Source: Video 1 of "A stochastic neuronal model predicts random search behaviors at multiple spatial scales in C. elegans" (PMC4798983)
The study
The authors track single adult C. elegans hermaphrodites searching on bare agar, measure velocity along the track at high resolution, and relate locomotory states to a model of the command neurons.

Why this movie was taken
It is one of four example clips illustrating how the worm's locomotory state changes over time. One worm (presumably wild type N2; the caption does not say) crawls on a foodless agar plate. A black ink spot, about 40 µm across, is painted near the middle of the body. A motorized stage moves continuously to keep the spot near the centre of the frame, so stage movement must be judged from the white streaks in the background, which are segments of the worm's earlier track. Single greyscale view. The authors' state label is printed at upper left. The behaviour is shown at normal speed and again slowed about 5-fold (label at upper right). The camera ran at about 30 frames per second. No scale bar or clock is visible in the frames supplied.

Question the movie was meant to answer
How does the spot move relative to the background streaks over time, and does the worm's locomotory state change?

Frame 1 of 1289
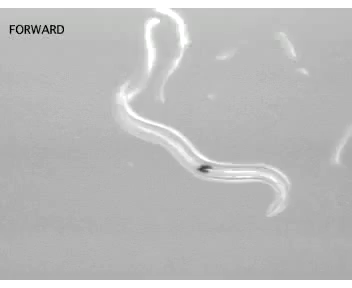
The worm is most likely in a forward run, its body thrown into a shallow travelling-wave posture on the agar. The authors label it FORWARD, and the fresh track joins the end near the forked streak, which makes that the tail and the sharply bent, tapered free end probably the head. One frame cannot show velocity, so the ink spot's movement past the old track segments must confirm this.

An adult hermaphrodite crawls on its side, held down by a thin water film. Dorsal and ventral body-wall muscles contract alternately, and the bends push against the groove in the agar to produce thrust. From other work, AVB and PVC command neurons promote forward movement through B-type motor neurons, while AVA, AVD and AVE promote reversal through A-type motor neurons. GABAergic D-type neurons relax the muscle opposite each contraction. Forward bends travel from head to tail; reverse bends travel from tail to head.

Without food, worms search by interrupting forward runs with reversals and pauses. The curved track behind this animal records earlier changes of heading, though not their cause. The experiment asks when the mid-body spot advances, stops or backs up, and whether such switches fit a model of competing command neurons.

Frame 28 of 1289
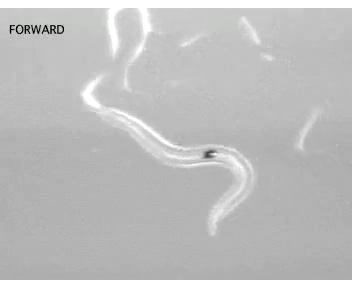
The worm is making a sustained forward run, with no pause or reversal over this 0.9 s. Measured against the old track segments, the ink spot advances along the body axis toward the bent end by roughly a sixth of a body length. For an adult about 1 mm long, that is near 0.2 mm/s. The tail slips out of its groove and leaves fresh track behind it, confirming the earlier head and tail assignment.

The deep anterior bend stays almost fixed on the agar while the body slides through it, so it lies farther from the nose and closer to the spot. The bend is therefore travelling head to tail along the body, with little slip. B-type motor neurons probably pass it backward: in other work, they sense bending in the segment ahead and activate their own muscles. The nose is now starting to curve the opposite way, probably beginning the next half-wave. AVB-driven forward drive fits, but no neural activity is recorded here.

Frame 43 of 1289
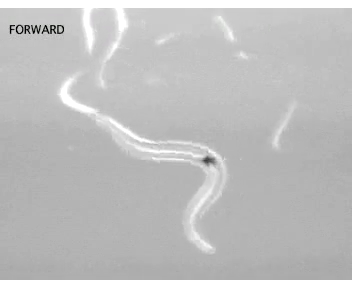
The worm keeps running forward at a steady pace and has started its next half-wave, confirming the earlier guess about the nose. Over about 0.5 s, the ink spot advances past the old track segments by roughly a tenth of a body length. That is again near 0.2 mm/s for a 1 mm adult, with no sign of a pause or reversal. The tail advances by a similar distance and leaves more fresh track.

The head has swung to the opposite side, forming a new bend near where the nose was at the start. The older bend still holds its place on the agar, and the mid-body is now entering it, so the body continues to follow the path set by the head.

Probably the head motor circuit has switched contraction to the opposite muscles, while B-type motor neurons pass the older bend tailward. Which side is dorsal cannot be told here. The head swing is part of forward undulation, so it need not mean a change of command state.

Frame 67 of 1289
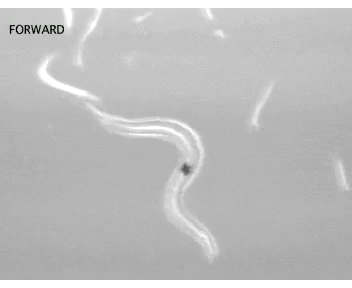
The worm is still in the same forward run, but its pace eases partway through. Over 0.8 s, the ink spot advances past the old track segments by about an eighth of a body length. Most of that comes in the first half, near 0.2 mm/s for a 1 mm adult, then it falls to roughly 0.1 mm/s. The spot neither stops nor backs up, so this is slowing within the forward state.

The spot has moved through the older bend while that bend stays almost fixed on the agar. The newer bend behind the head also holds its place, so the body carries two opposite bends and slips little. The nose first extends along the new direction, then curls back, probably starting another half-wave.

The slowing probably reflects weaker or slower wave propagation, from fluctuating forward command drive or the changing body posture. This brief dip cannot separate these causes, or show whether a pause is coming.

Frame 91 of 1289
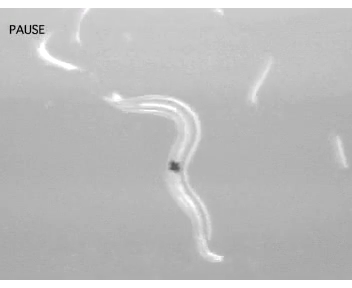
The forward run is losing drive and, by the authors' label, the worm has just entered a pause. Over 0.8 s the ink spot advances past the old track segments by about a tenth of a body length, but unevenly. The pace first picks up again to about 0.16 mm/s for a 1 mm adult, then falls to about 0.09 mm/s as the label changes and near 0.03 mm/s by the end. The spot is still creeping forward, so the stop is not quite complete, and it has not backed up. Because the earlier dip partly recovered, it was a separate fluctuation in drive rather than one continuous slide into this pause.

The trunk keeps its two opposite bends on the same path, but the head stays active: the nose curves to one side, opens, then swings within about 0.25 s into a sharp hook the other way. The trunk is decelerating, though not yet still, during that swing. Head muscles are driven by their own motor neurons, so they can probably keep probing while the trunk wave weakens; in other work, head oscillation persists after the premotor interneurons or the ventral cord motor neurons are ablated (PMC5780044). Underneath, AVB and PVC drive has probably fallen without AVA, AVD and AVE taking over. Whether a reversal or renewed forward movement follows remains open.

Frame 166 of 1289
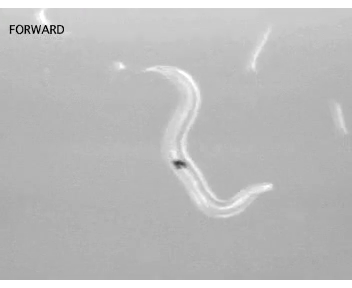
The worm paused for about 1.2 s by the authors' label and then resumed its forward run without a reversal. During the pause the ink spot stops and drifts back past the old track segments by only about 1% of a body length. The tail tip slips back farther, about 3%, beyond its bright patch of track, so the rear of the body gives way more than the middle. This could be elastic recoil as muscles relax or a brief, weak reversal drive.

The spot is moving forward again shortly before the forward label returns. After it, the spot advances about an eighth of a body length in 1.5 s. That is near 0.08 mm/s for a 1 mm adult, less than half the pace of the first run, and the tail leaves the patch behind.

The nose hook relaxes, then the head forms a deep new bend to the same side. This bend soon holds its place on the agar while the body slides through it. The trunk kept its bends through the pause, so the wave restarts from that posture. Probably AVB and PVC drive recovered before AVA, AVD and AVE could take over, so in this case the pause was not a step into reversal. Opposing drives that briefly balanced could look the same.

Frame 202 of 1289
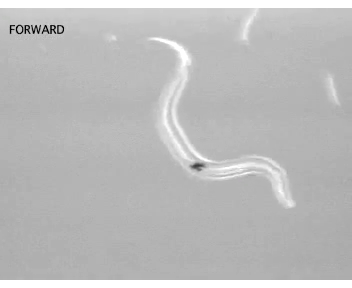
The resumed forward run gathers pace, so the worm has recovered from the pause into sustained crawling. Over 1.2 s the ink spot advances past the old track segments by roughly a sixth of a body length, starting near 0.1 mm/s for a 1 mm adult and rising to about 0.15 mm/s. That is still slightly below the first run, and the spot does not back up. The tail appears to slide out of its curved groove, leaving a bright arc of fresh track.

The head swings smoothly to the opposite side within about a second, adding a new bend, and by the end the nose starts to straighten. The earlier deep bend stays nearly in place on the agar as the spot enters it, so the wave again travels tailward with little slip.

AVB and PVC drive has probably strengthened, letting B-type motor neurons couple head bending to the trunk again, unlike the pause, when the head moved while the trunk stalled.

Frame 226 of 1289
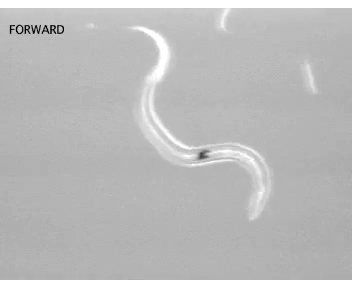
The worm keeps up a steady forward run, with no new pause or reversal. Over 0.8 s the ink spot advances past the old track segments by about an eighth of a body length, roughly 0.15 mm/s for a 1 mm adult. The run has therefore held its recovered speed, and the tail leaves a longer arc of fresh track.

The spot is leaving the older bend for the straighter stretch ahead, while both bends stay nearly in place on the agar. The nose does not go on to the opposite side, as its earlier straightening might have suggested. It curls progressively back toward the inside of the newest bend, deepening and lengthening it.

Head muscles on that side have probably contracted again before the half-wave finished, while B-type motor neurons keep passing the existing bends tailward. Head curvature and trunk drive can thus vary partly independently. A deeper head bend could steer the path, but the run must continue to show that.

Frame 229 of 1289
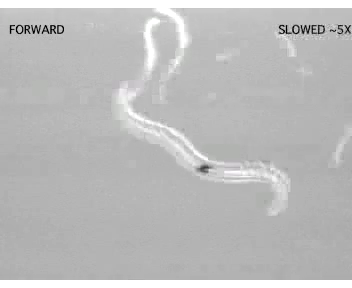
The worm has not changed its posture here. The movie has cut from the end of the normal-speed clip back to what appears to be the start of the same behaviour, now slowed about 5-fold. The label changes, and body shape and old track switch together within a few frames, too fast for muscle-driven crawling. The animal again has its sharply bent head and its tail near the forked track, as at the beginning, so the jump is not a turn, reversal or burst of speed. The run at the end of the first clip has no visible outcome, and whether its deeper head bend steered the path stays unknown.

The worm is again labelled as in its first forward run, probably under AVB and PVC drive. From here, 30 movie frames cover only about 0.2 s of behaviour, so speeds must be rescaled. The replay should help show whether the trunk slows gradually or abruptly before the pause, and whether the small backward drift is recoil or brief reversal drive. Fine body detail is unreliable until the blocky compression clears.

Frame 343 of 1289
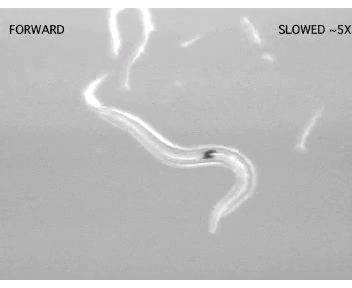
The worm repeats its first forward run, and the slowed replay shows its drive holding, even rising a little, before any loss of speed. In about 0.8 s of behaviour, the ink spot advances past the old track segments by roughly a sixth of a body length. Its pace climbs gently from about 0.17 to just over 0.2 mm/s for a 1 mm adult. There is no detectable stall or backward step, so the slowing before the pause has not begun.

The nose first extends from its hook, drawing the head out behind the deep bend, and only at the end does its tip turn the opposite way. Head motor neurons, such as SMD and RMD in other work, have probably begun switching contraction to the other side. The trunk does not pulse with this switch: the deep bend stays fixed on the agar and the tail leaves its groove. Sustained AVB-driven forward drive would fit, with thrust shared among bends along the body. The small gain in speed could reflect stronger drive or the head extending out of its hook.

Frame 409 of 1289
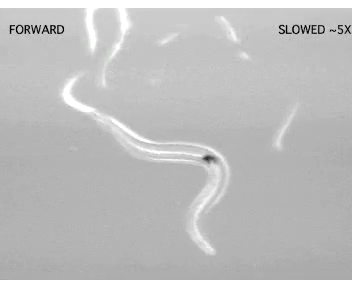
The worm completes its head swing within the same forward run, and the trunk keeps its drive throughout. In about 0.45 s of behaviour the ink spot advances past the old track segments by roughly a tenth of a body length, still near 0.2 mm/s for a 1 mm adult, without a detectable stall or backward step. The slowing has not begun.

The nose turns to the opposite side early on, then extends along the new heading, leaving a bend close to where the nose began. The older bend stays almost fixed on the agar as the mid-body slides into it, and the tail lays down more track.

As the mid-body enters this bend, body-wall muscles on its inner side are probably shortening under B-type motor neuron drive, while D-type neurons relax the outer side. Meanwhile the head muscles have switched sides, so two opposite half-waves coexist. Because speed holds through the switch, head reversal of bending alone does not cost the worm forward drive.

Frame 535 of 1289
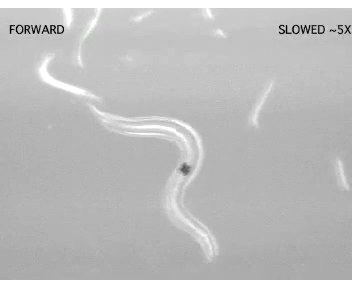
The worm is still in its forward run, but its drive dips here and then partly recovers, while the label still reads FORWARD. In about 0.9 s of behaviour, the ink spot advances past the old track segments by roughly a seventh of a body length. For a 1 mm adult that is near 0.2 mm/s in the first half. It then falls to about 0.12 mm/s and climbs back to about 0.15 mm/s by the end, with no stop or backward step. The trunk therefore eases over a few tenths of a second without halting.

The spot passes through the older bend, which stays nearly fixed on the agar, so the worm slows without obvious slip. The nose first turns further to one side, extends along that heading, then begins curling back. Slowing starts as the nose extends, just before this curl, and the pace recovers while the curl deepens, so the curl is unlikely to cause the dip.

Probably AVB-driven excitation of B-type motor neurons weakens briefly, so each segment bends more slowly while the wave pattern survives. The partial recovery favours a passing fluctuation in forward drive.

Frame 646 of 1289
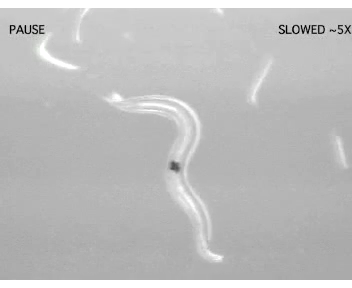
The worm's forward drive falls away, carrying it into the pause by a graded slowdown rather than a sudden halt. Over about 0.8 s of behaviour, the ink spot advances roughly a tenth of a body length past the old track. Its pace starts near 0.17 mm/s for a 1 mm adult, falls to about 0.09 mm/s as the label changes, and reaches about 0.05 mm/s or less at the end. The spot still creeps forward at the label change, and no backward step is detectable.

The nose curls further to one side while the trunk still moves well. The curl is deepest as the speed starts to drop, then opens as it falls further. Around the label change the tip swings over, and about 0.25 s later it has formed a sharp opposite hook. The flip therefore cannot have started the slowing. The curl overlaps its onset, so timing alone does not exclude a contribution from it.

The trunk keeps its bends, and the tail creeps on slightly. Probably AVB excitation of B-type motor neurons is fading over several tenths of a second, while head motor neurons keep switching sides. Early AVA engagement opposing forward drive could look similar.

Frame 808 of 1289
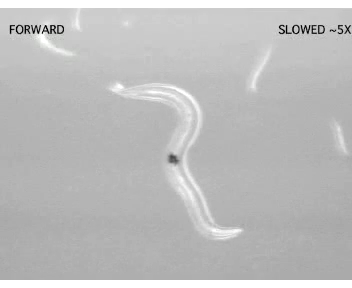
The worm comes to a stop, drifts back slightly, then restarts its forward run without developing a reversal. In this roughly 1.2 s of behaviour the ink spot stops within the first tenth of a second and soon begins to slip tailward past the old track. It loses about 1% of a body length, most of it within 0.4 s, and then creeps back more slowly. The tapered tail slides back farther and later, by about 3%, beyond its bright patch of track, so the rear of the body moves more than the middle.

The nose hook relaxes and the head nearly straightens during the pause, then the nose begins a new bend to the same side. The spot turns forward again 0.1–0.2 s before the label returns to FORWARD and quickly reaches about 0.08 mm/s for a 1 mm adult. The tail draws back up to its patch.

The slow backward creep fits passive relaxation of bent muscle and cuticle, but weak AVA-driven A-type activity could also cause it, and the larger slip at the tail does not decide between them. I see no headward-travelling bend, so a committed reversal is unlikely. AVB drive probably recovered, re-engaging head and trunk nearly together.

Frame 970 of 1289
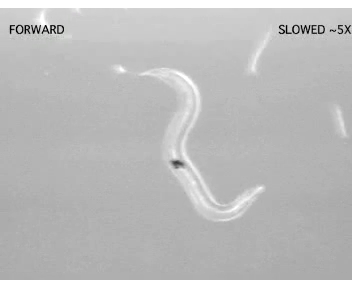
The worm is back in a sustained forward run, but at a modest, nearly constant pace rather than its pre-pause speed. In about 1.1 s of behaviour the ink spot advances past the old track segments by roughly a tenth of a body length, just under 0.1 mm/s for a 1 mm adult. Its steps are similar throughout, with no detectable stall or backward movement. The restart therefore levels off at first.

The nose sweeps further to the side it chose at the restart, then extends along that heading, leaving a deep bend behind it. This bend and the rear bend stay nearly fixed on the agar as the body slides through, and the tail draws clear of its bright patch. The wave thus travels tailward with little slip, and head and trunk are working together again.

AVB and B-type motor neuron drive has probably recovered enough to sustain the wave, though only partly. The deep head bend could also be costing speed.

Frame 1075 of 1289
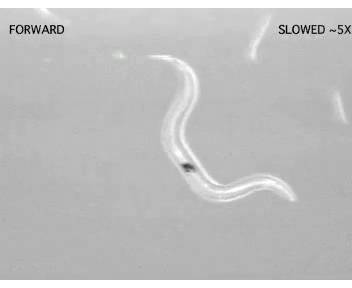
The worm's recovered forward run now gains speed clearly while its head swings smoothly to the opposite side, adding a new bend. In about 0.75 s of behaviour, the ink spot advances past the old track segments by roughly a tenth of a body length. Its pace nearly doubles, from about 0.08 to nearly 0.15 mm/s for a 1 mm adult, with no detectable stall or backward step. The restart therefore comes in two steps: a slow crawl, then a second rise.

The nose first extends, then curves over. The deep bend behind it opens somewhat but stays nearly fixed on the agar as the spot nears it, so the body still follows the head's path with little slip. The tail tip is hard to separate from its fresh track.

Head motor neurons have probably switched contraction to the opposite muscles while B-type motor neurons pass older bends tailward. Unlike the flip around the start of the pause, when the trunk was losing speed, this swing accompanies a gain in trunk progress. Easing of the deep bend could aid that gain, but stronger AVB drive would look the same.

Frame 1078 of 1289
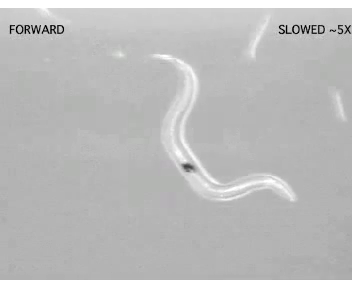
The worm has not visibly changed state: it remains in the same forward run, with its head and trunk bends unchanged. These three slowed frames cover only about 0.02 s of behaviour, far less than the second or so that a head swing has taken in this animal. The old track segments shift slightly tailward past the ink spot, by under 1% of a body length. That direction fits continued forward crawling, but the step is too small to give a reliable speed or show whether the run is still gaining pace.

The small change in apparent body texture comes with a refresh of the video compression, so it is not evidence of muscle contraction. Forward command drive has probably continued without interruption, with B-type motor neurons holding the same bends as they pass slowly tailward. A short, stable interval like this cannot distinguish stronger AVB drive from easier posture as the cause of the earlier rise in speed.

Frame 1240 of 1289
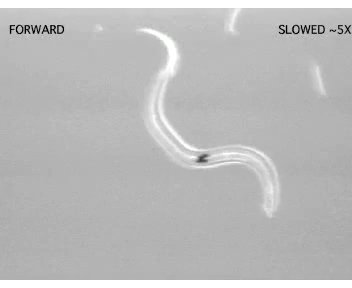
The worm's forward drive has levelled off at a higher pace after the pause. In about 1.15 s of behaviour the ink spot advances past the old track segments by roughly a sixth of a body length, about 0.15 mm/s for a 1 mm adult. That pace holds nearly constant throughout, still below the first run. No stall or backward step is detectable. The tail now separates clearly from a bright arc of fresh track that lengthens behind it.

The spot enters the older bend and reaches its far side while that bend stays nearly fixed on the agar, so the tailward wave still runs with little slip. The nose curls further into the newest bend, partly straightens as the head extends, then curls in again on the same side. Head motor neurons have probably re-excited the same muscles before the half-wave could reverse.

Speed holds while this front bend grows, which weakens my earlier idea that a deep head bend slows the worm. Recovery of AVB and B-type drive is now the likelier reason for the earlier rise, though neither was recorded.

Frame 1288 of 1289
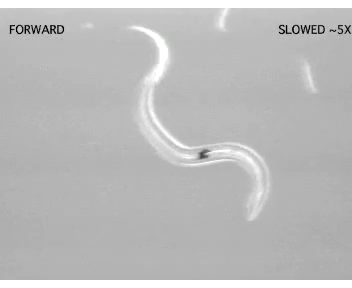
The worm ends the movie still in its recovered forward run, with drive holding or easing very slightly rather than rising further. In about 0.35 s of behaviour the ink spot advances past the old track segments by roughly a twentieth of a body length, about 0.13 mm/s for a 1 mm adult. The tail moves a similar distance, lengthening the arc of fresh track, which stays put on the agar.

The nose curls further into the same bend, probably as head muscles on its inner side keep contracting, while the trunk follows its path with little slip. The sudden-looking step in this curl coincides with a compression refresh, so its true speed is uncertain.

Overall, the worm went from forward to pause and back to forward, with only a slight backward drift. That fits command drive that can lapse without the reversal neurons taking over, though no neuron was recorded. Whether the deep head bend changes heading remains unanswered.

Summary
An adult worm crawls by passing alternating dorsal and ventral muscle contractions from head to tail. In other work, AVB and PVC drive this through B-type motor neurons, while AVA, AVD and AVE drive reversal. In the normal-speed clip, this worm first ran forward near 0.2 mm/s (assuming a 1 mm adult), its bends staying nearly fixed on the agar as its body slid through them. Its pace dipped to about 0.12 mm/s near 2 s, partly recovered, then fell to a stop just after 3 s, during a pause labelled from about 2.8 to 4 s. The head swung into a hook as the trunk decelerated; the trunk then kept its bends and drifted slightly tailward. Forward movement restarted near 3.8 s, just before the label changed. The worm crawled near 0.08 mm/s for over a second, then rose to about 0.15 mm/s by 6 s and held close to that. From frame 229 the movie replays the same episode about 4.7-fold slower (labelled ~5X), so both clips show one transition. Forward drive probably lapsed and recovered without reversal drive taking over, but no neuron was recorded.

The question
The movie answers this clearly for one episode: the state changes from forward to pause and back to forward. Against the old track, the spot advances steadily at first (frames 1–43; slowed, 229–409). It slows in two steps, the second leading into the pause (43–91; slowed, 409–646), stops and slips back about 1% of a body length, then advances again (91–166; slowed, 646–808). The recovered run continues to the end (166–226; slowed, 808–1288). No sustained reversal occurs; in the authors' forward–pause–reverse clip, by contrast, the spot backs up over a long distance. Speeds are estimates without a scale bar. The movie only partly bears on the wider aim. It fits a command-neuron model in which neither side dominates during a pause, but cannot show whether both sides were quiet or both active and balanced.

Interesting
1. The head swings into an opposite hook within about 0.25 s while the trunk is losing speed, and it keeps moving while the trunk is stopped. Head motor circuits may stay active when trunk drive lapses; in other work, head oscillation survives ablation of premotor interneurons or ventral cord motor neurons (PMC5780044). The decoupling is clear; its neural basis here is a guess. Imaging calcium in SMD, RMD and B-type neurons together across many pauses would test it.

2. The body drifts backward during the pause, about 1% of a body length at the spot and about 3% at the tail, with no visible headward wave. This could be elastic recoil or weak AVA drive. I am fairly sure of the drift, but not of its cause. If it persists when AVA is silenced optogenetically, recoil is favoured; calcium imaging of AVA would show any weak activation.

3. Speed fades over about 0.6 s, then takes about 2 s to rebuild in two steps, the second as the head swings to its other side, while the trunk bends persist. Motor output may be graded even if command states switch abruptly, and posture may be held as the starting point for the next wave. I am moderately confident of the time course, from one event. Spot velocity aligned to many pauses, with AVB imaging, would separate gradual neural drive from mechanical smoothing.

